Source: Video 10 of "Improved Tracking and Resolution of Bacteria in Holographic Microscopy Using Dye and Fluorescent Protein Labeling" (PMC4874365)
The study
The authors use a custom Mach-Zehnder off-axis holographic microscope to image bacteria and a microalga, with and without dyes or a fluorescent protein, and examine amplitude and phase contrast.

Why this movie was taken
It shows a crowded culture (about 10^8 cells/mL) of E. coli Top-10 carrying a plasmid for the cyan fluorescent protein Cerulean, in a chamber given as 0.8 mm deep. A companion movie shows an unlabelled culture. This is a single-panel greyscale phase reconstruction with 488 nm illumination, not a fluorescence image: grey level reports optical phase shift, which depends on cell thickness and refractive index difference from the medium. Objects out of focus can appear as diffraction rings, and the background can contain laser speckle. No clock, label or scale bar is seen in the frames supplied; frame interval and scale are not stated for this movie, and some frames are repeated.

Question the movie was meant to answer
What can be distinguished in phase in a dense culture of Cerulean-expressing cells, and how do any visible objects look and change over time?

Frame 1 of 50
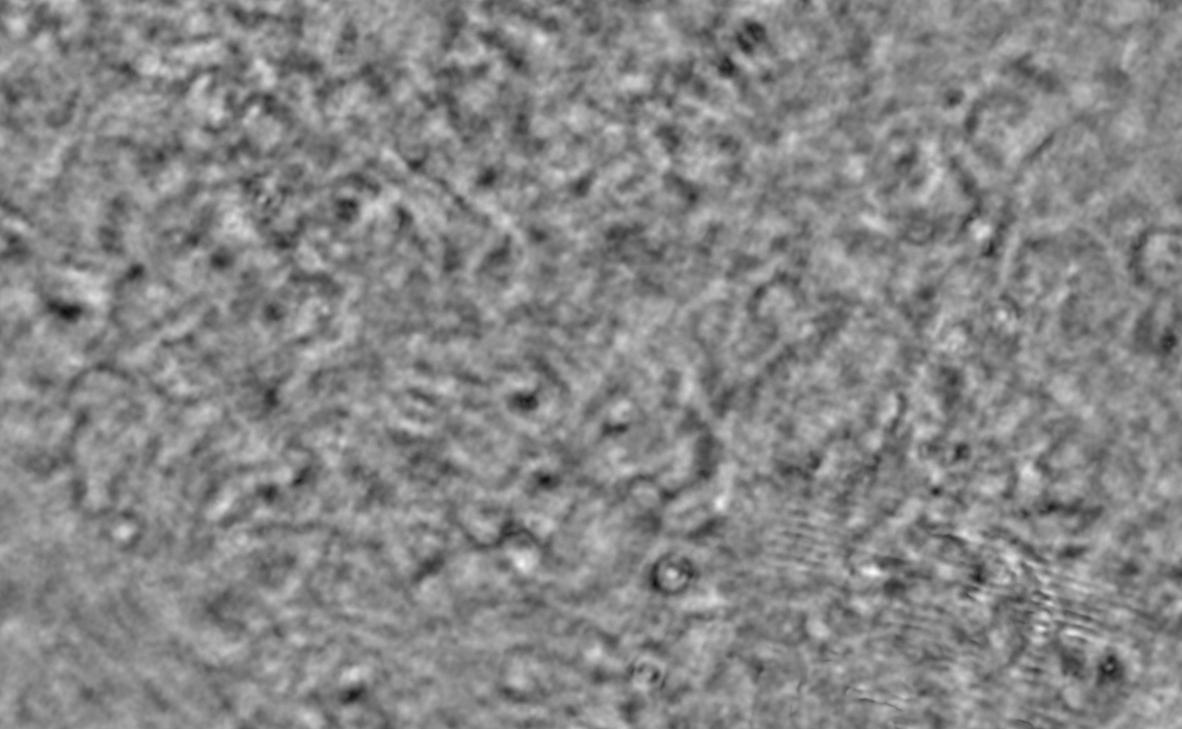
The system is a crowded suspension of E. coli Top-10, rods typically about 1 by 2 µm, whose plasmid makes them build the fluorescent protein Cerulean. Each cell delays light because its cytoplasm, packed with protein, ribosomes and nucleic acid, has a higher refractive index than the medium. Cerulean adds to that protein load, but its excitation peaks near 434 nm (PMC3066204) and it absorbs only weakly at 488 nm, so any phase effect of its own is probably small, and this image cannot show which cells express it. The experiment asks whether individual cells can still be picked out in phase, and whether they drift, tumble or swim.

At 10^8 cells/mL, cells sit on average roughly 20 µm apart, but a 0.8 mm depth would stack about 800 beneath each 100 µm square. Their scattered light therefore overlaps, which probably makes most of the mottled texture here; how much fixed laser speckle adds cannot be told from one frame. A few compact dark spots are candidate cells near focus, and the ringed objects are probably cells or other particles at other depths. None shows a convincing rod outline, septum or internal structure, so growth and division cannot be judged. One frame also cannot separate swimming cells from passively suspended ones; persistence and displacement in later frames will test that.

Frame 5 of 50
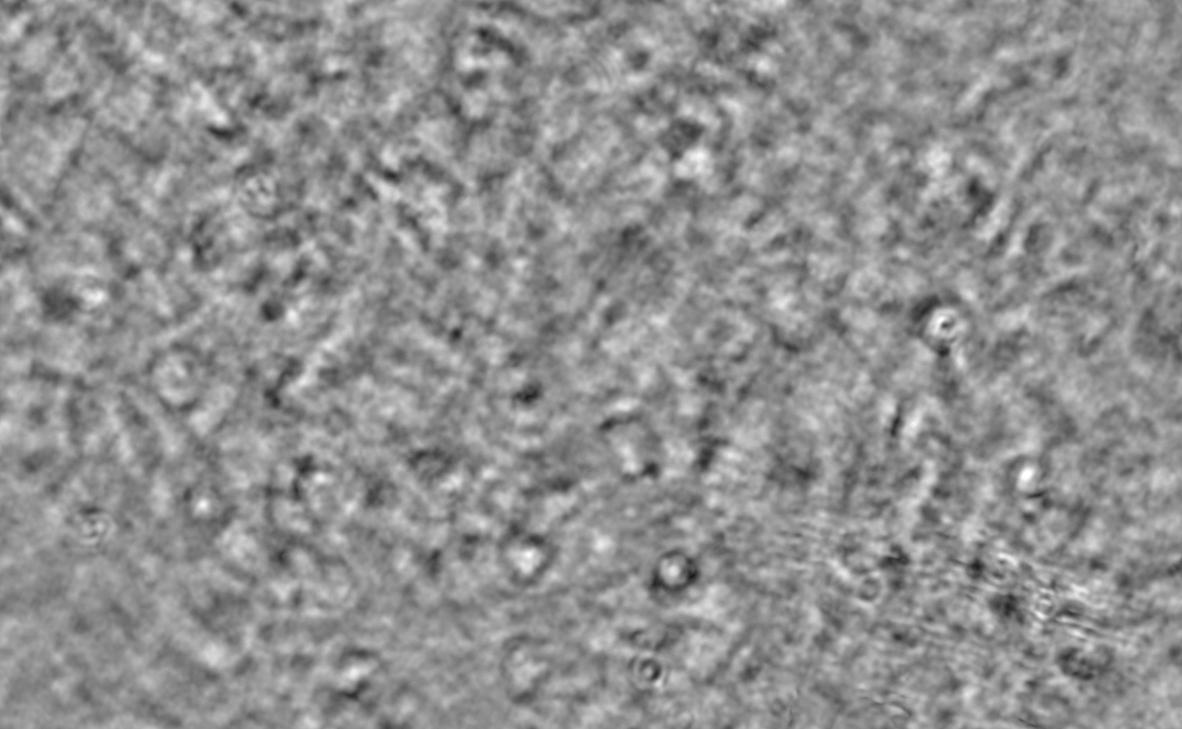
The suspended bacteria are moving independently rather than being carried by one current. A ringed object near the thinly mottled edge shifts outward over all five frames by about its own ring width, while a ringed object lower in the field stays put. That second one is probably a cell stuck to the chamber wall, or a fixed speck in the optics.

Other candidate cells keep their position but change their phase pattern. On the right, a vague bright patch becomes a crisp body with a dark centre by frame 5. One dark spot sharpens into a compact, bright-centred body by frames 3 and 4 and then fades, and a small ring near the fixed object blurs and then turns crisp. Such cells are probably moving through focus or turning end-on, since a tilted rod presents a different optical path. None of these changes suggests growth or loss of Cerulean.

Brownian motion could explain all this. Some E. coli laboratory strains, such as JM109, are poorly motile (PMC8755817), and Top-10 may be similar. Without a frame interval or scale, the steady shift cannot be assigned to swimming, local flow or diffusion.

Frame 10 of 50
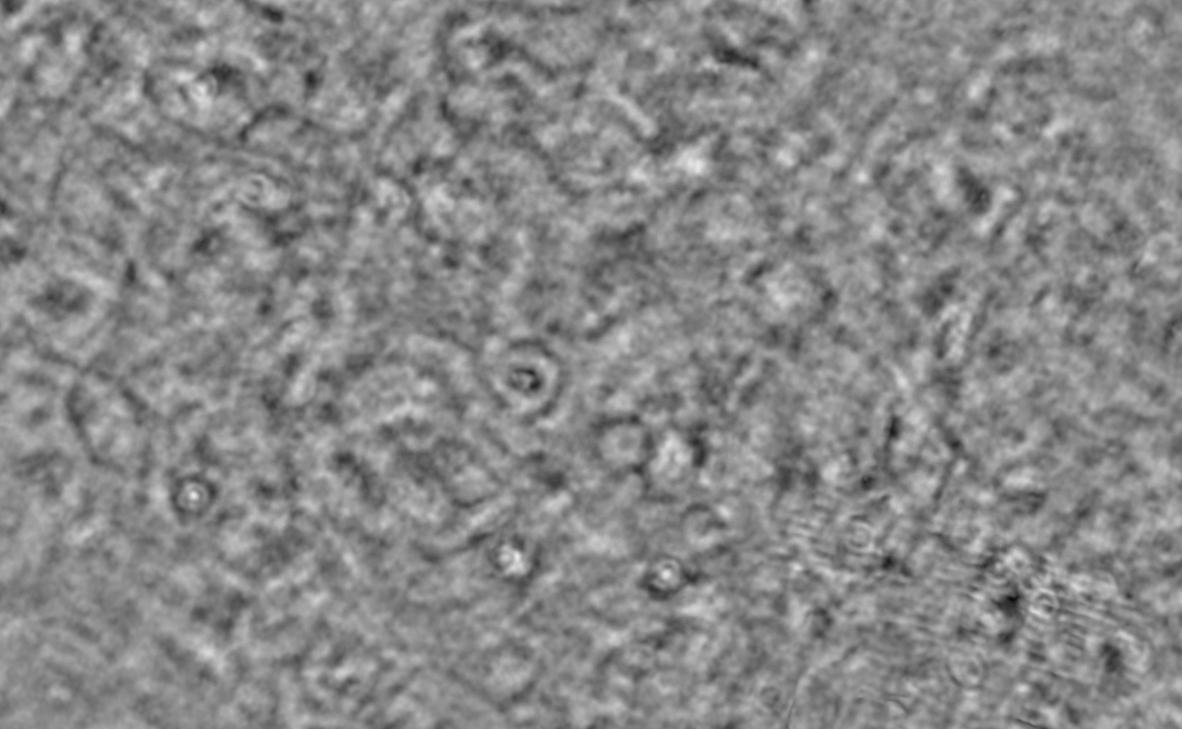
The bacteria keep wandering through the focal depth one by one, each with its own timing, as expected of freely suspended cells rather than a culture swept along together. A candidate cell near the middle shifts by less than half its own width while its small dark spot darkens and then gains a widening ring, the pattern expected as its scattered light defocuses. Toward the lower left, another sharpens from a faint spot into a crisp ringed body, and right of centre a wide, bright-centred ring appears by frame 8, probably a cell farther from focus. Meanwhile the right-hand body that had become crisp loses its compact form, and the small ring below the "fixed" object is crisp again at frame 8 but gone by frame 10.

That object now changes its own ring pattern and shifts slightly, so an optical speck is less likely than a loosely attached or slow-moving cell. The outward-drifting ring also fades from view, so its course cannot be followed further.

Brownian motion and reorientation probably suffice; no sustained swimming run is seen. Lost contrast probably means lost focus, not lysis or Cerulean loss.

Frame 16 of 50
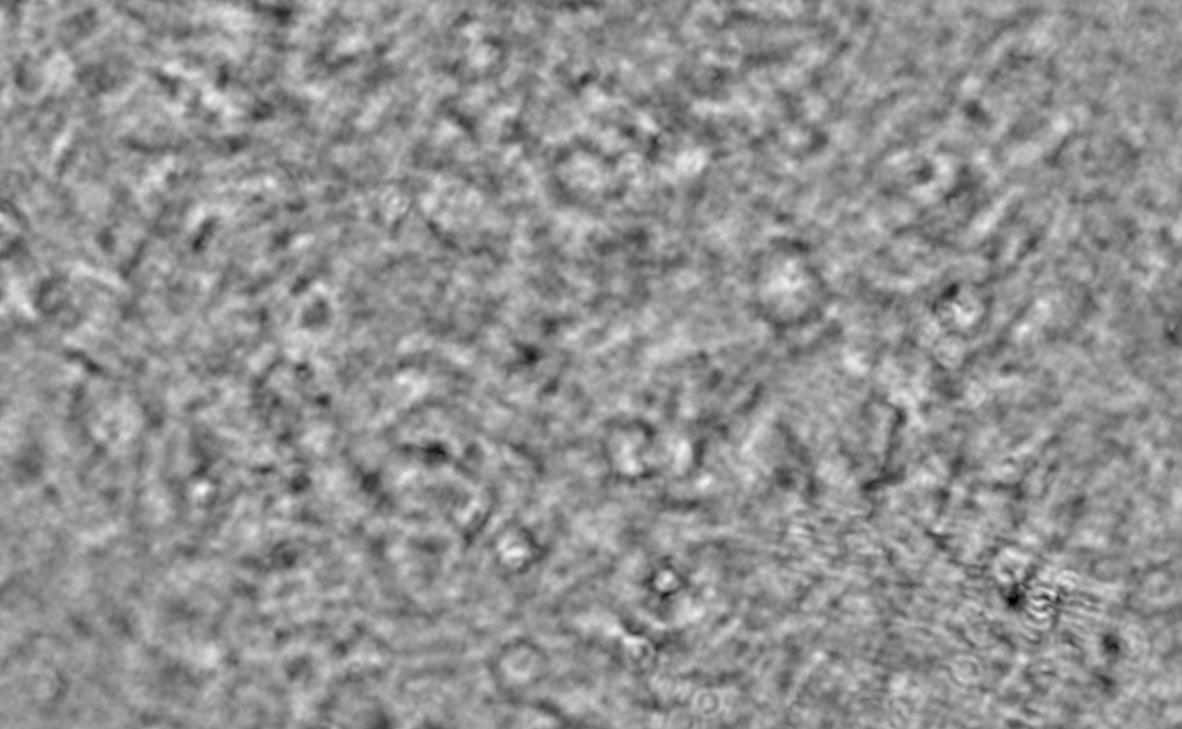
The bacteria are still moving separately, and the central cell now reverses its earlier change while it travels. Its outer ring is clear at frames 10 to 12 and gone by frame 14, leaving a compact dark body that blurs to a spot by frame 16. Over the same frames the cell moves by most of its own width. A return from ring to compact body suggests it shifts in depth both ways, or tilts, and the travel shows it is not firmly held. Brownian motion would allow both; steady sinking fits less well.

Lower down, two candidate cells hold nearly the same place while their rims and centres change. They may be tethered or resting on a surface but free to wobble. The lower-left cell loses its ring after frame 12 and remains as a bright spot in the same place.

On the right, an elongated patch resolves into two neighbouring ringed bodies by frame 14, and the upper one then dominates. They are probably two cells at different depths; a dividing pair is possible, but no septum is visible. The wide ring right of centre persists around a bright core. Still no swimming run appears.

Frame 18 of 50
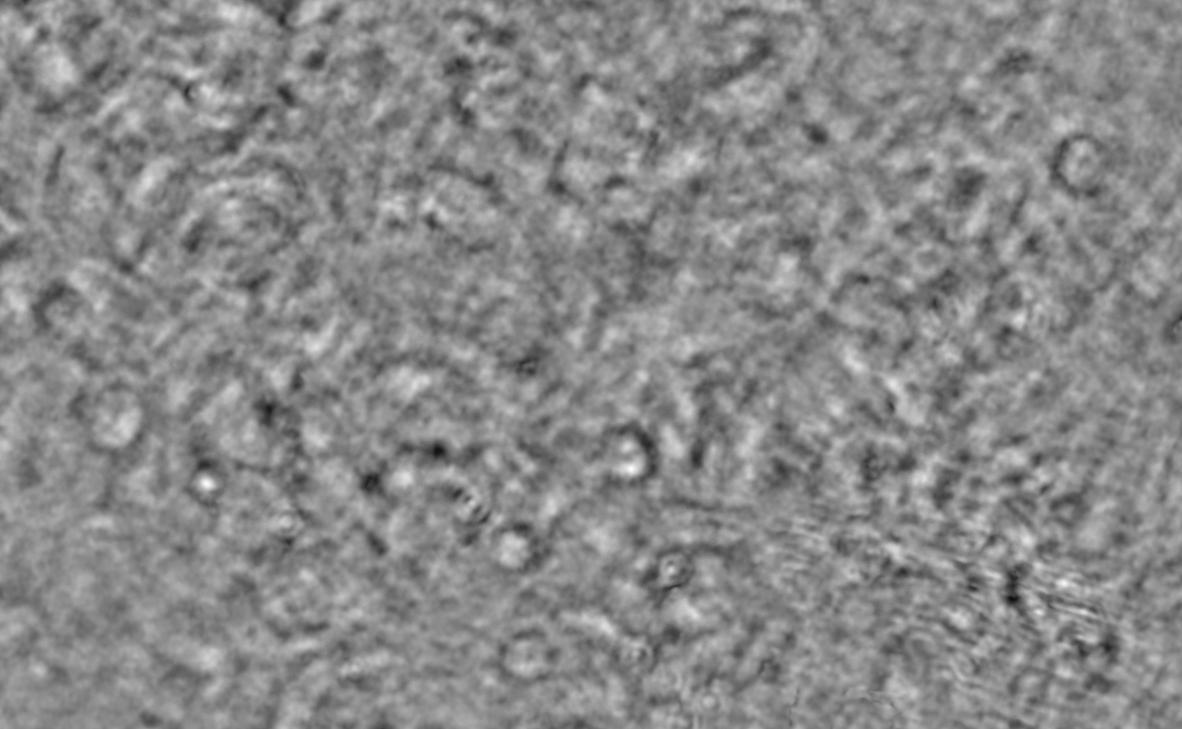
The suspended bacteria keep exchanging places in the focal depth, some within a single frame interval. The upper of the two right-hand bodies is compact at frame 17 and unrecognisable by frame 18, while a ringed body nearer the upper right edge goes from faint to crisp. The lower ringed cell that had stayed sharp since the start loses its dark rim at frame 17 and is only partly recovered by frame 18. Two small ringed bodies, at the lower left and lower right, are crisp only at frame 17; the first remains as a faint speck close by at frame 18, while the second cannot be found again. These are probably cells, or smaller particles, crossing focus, and the second may also be moving sideways.

Other candidates stay put: the lower-left cell regains a bright centre with little displacement, and one near the lower middle keeps its ring. Just below mid-field, two adjacent bodies become one dark-rimmed body as the neighbour's pattern disappears. That is more likely one cell defocusing than two merging, and gives no evidence of division.

Opposite changes in different cells argue against a global focus shift, but diffusion and swimming remain unseparated.

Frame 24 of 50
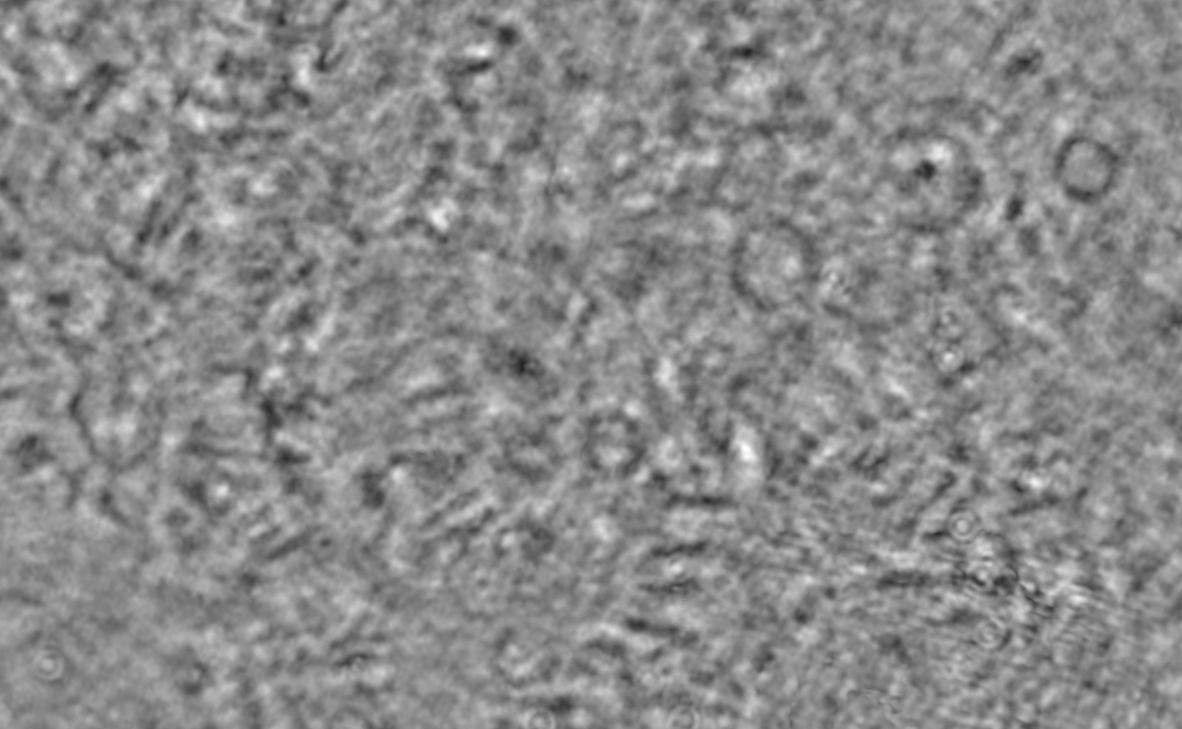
The cells keep drifting through the focal depth independently, and several move out of focus while others come into view. The dark-rimmed cell below mid-field opens into a ring by frame 20, then weakens with only a small sideways shift. The lower-left bright-centred cell and a neighbour of the mid-field cell lose definition around frame 21. At the upper right, a ringed body barely moves and keeps its ring size as its centre evens out. Beside it, a dark centre gains a broad ring by frame 24. The wide ring right of centre, dim at frames 18 to 20, is clear again by frame 22, and the right-hand pair lost at frame 18 shows again in nearly the same place. Both returns suggest cells that left focus rather than left the area.

The central candidate cell darkens at frame 20 and stays nearly in place, although its earlier travel argues against firm attachment.

The small ringed body at lower left stays within about one ring radius, so slow drift through focus fits better than fast movement. A similar one at lower right holds its place from frame 20 to 24 and could be a stuck particle or an optical feature. No swimming run or division is seen.

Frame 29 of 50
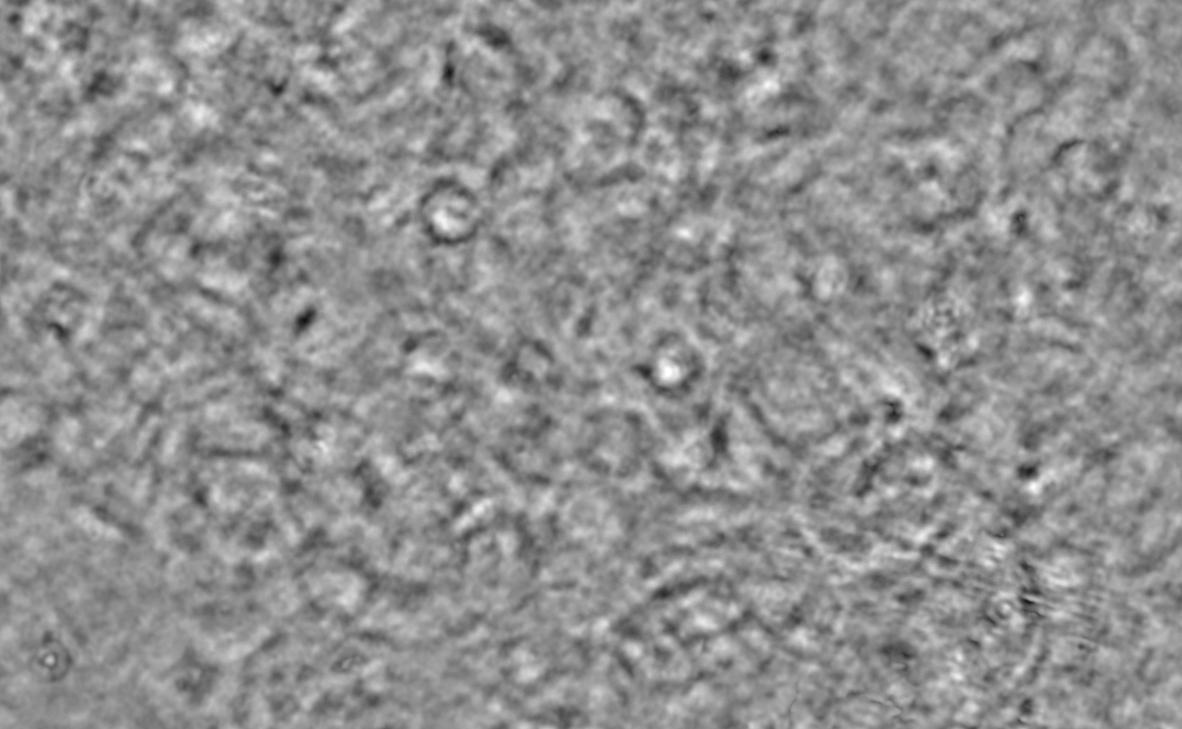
The bacteria keep changing depth or tilt on their own schedules, and two now develop gradually enough to follow. In the upper left-centre, a candidate cell goes from a bright fleck to a partial dark rim by frame 25 and a crisp ring by frame 28, with almost no sideways travel. Just right of centre, a bright patch tightens into a dark-rimmed body by frame 29. Meanwhile the central dark cell sharpens at frame 27, then becomes a weak ring, and the upper-right ring breaks up in place. These opposing changes again fit Brownian wobble better than a shared focus shift.

A short oblique dark body left of centre, clear at frame 27, faint at frame 28 and dark again at frame 29, is the nearest to a rod outline so far, perhaps a cell close to focus.

The small lower-left ringed body gains contrast while shifting by less than its ring radius, so it may be drifting slowly or loosely held. The one at lower right vanishes by frame 25 and another appears elsewhere by frame 29, so these may be mobile or intermittent optical features. No division or swimming run is seen.

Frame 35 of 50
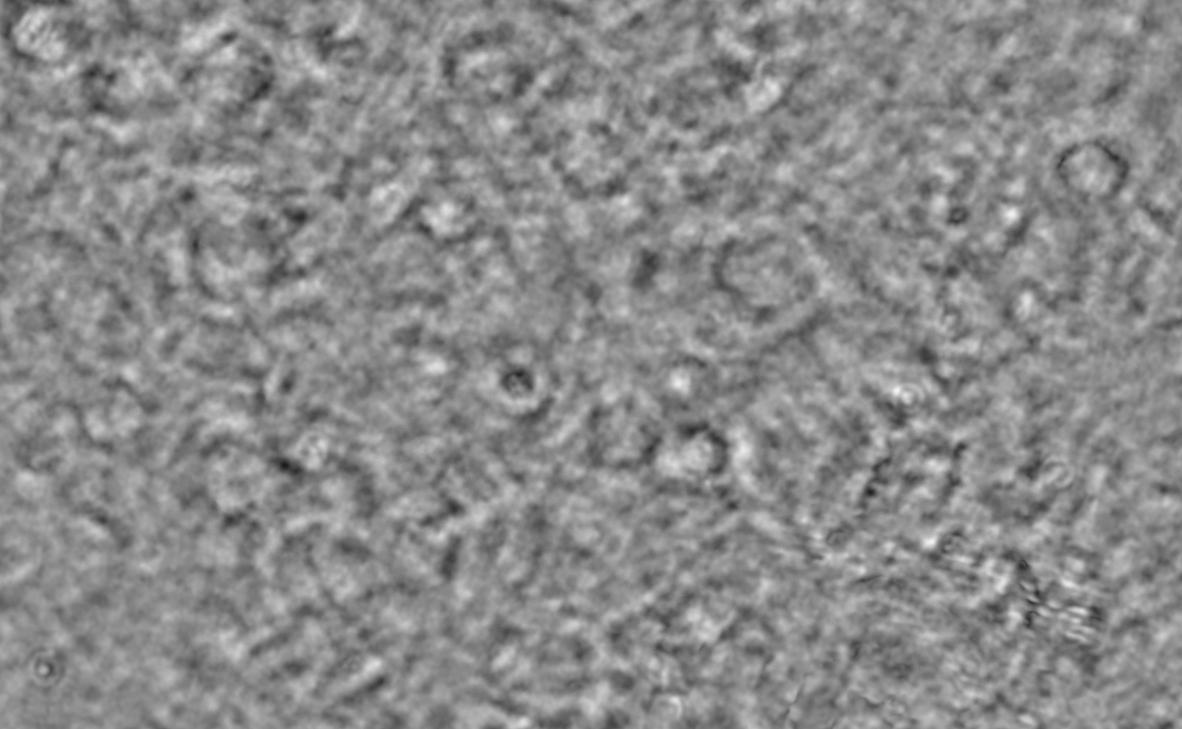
The bacteria keep wobbling through focus on separate schedules, and several now retrace changes seen earlier. The central cell, a weak ring at frame 29, condenses into a dark spot by frame 33 and a compact dark body with a bright halo by frame 35. The upper-right ring re-forms from frame 31 and is crisp by frame 33 at nearly its earlier size. Its break-up was therefore not lysis; tilt or light from an overlapping cell is likelier than a large excursion in depth. The ringed cell at upper left-centre, still crisp at frame 31, loses most of its rim by frame 35, and the bright-centred cell right of centre shrinks to a small spot. All four shift by less than about half their own width, which suggests slow diffusion or loose tethering.

The rod-like body left of centre keeps its place and slant through frame 33 but is gone by frame 34, perhaps because it tilted or left focus. Below the bright-centred cell, a dark spot beside a bright patch gives way to one dark-rimmed body; whether this is one cell or two is unclear.

No swimming run or division is evident.

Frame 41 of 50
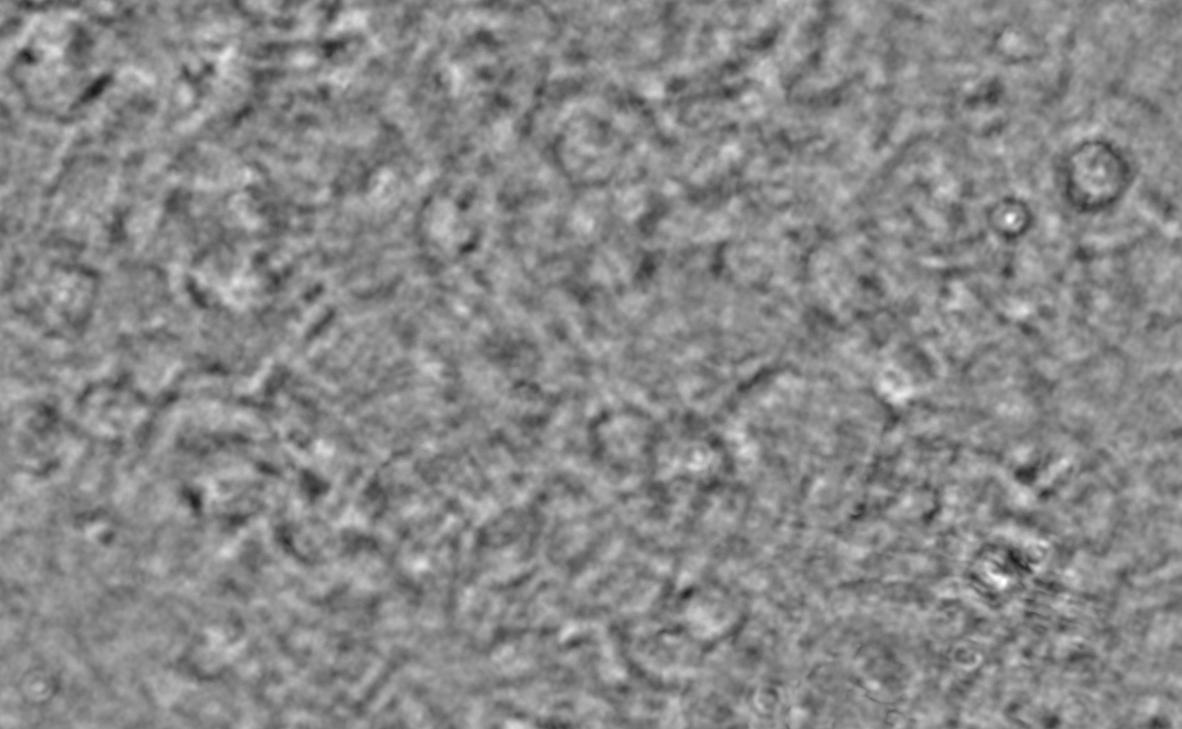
The bacteria continue to wander in depth independently, and the strongest new arrival is at the lower right. There a body absent at frame 35 shows a dark rim by frame 37, is crisp at frames 38 and 39, and keeps its place as it blurs by frame 41. Such an abrupt entry without travel probably means a cell crossing into focus. The central cell does the opposite: its compact body and halo weaken through frame 38 to a smudge at frame 39 and a trace by frame 41, while shifting by about half its width. Beside the upper-right ringed cell, a bright fleck gains a crisp dark rim without travelling. These changes fit Brownian motion in depth or tilting, not lysis or a shared focus shift.

Below mid-field, the dark-rimmed body gains a bright centre and then weakens, while its left neighbour's ring sharpens by frame 39 and then fades. They are probably two cells at different depths; no septum is visible.

The oblique bars left of centre by frame 41 could be rods near focus, but their aligned edges may be interference fringes.

The small lower-left ringed body fades after frame 37 and shifts by more than its ring radius by frame 41, so it is not stuck. No swimming run is seen.

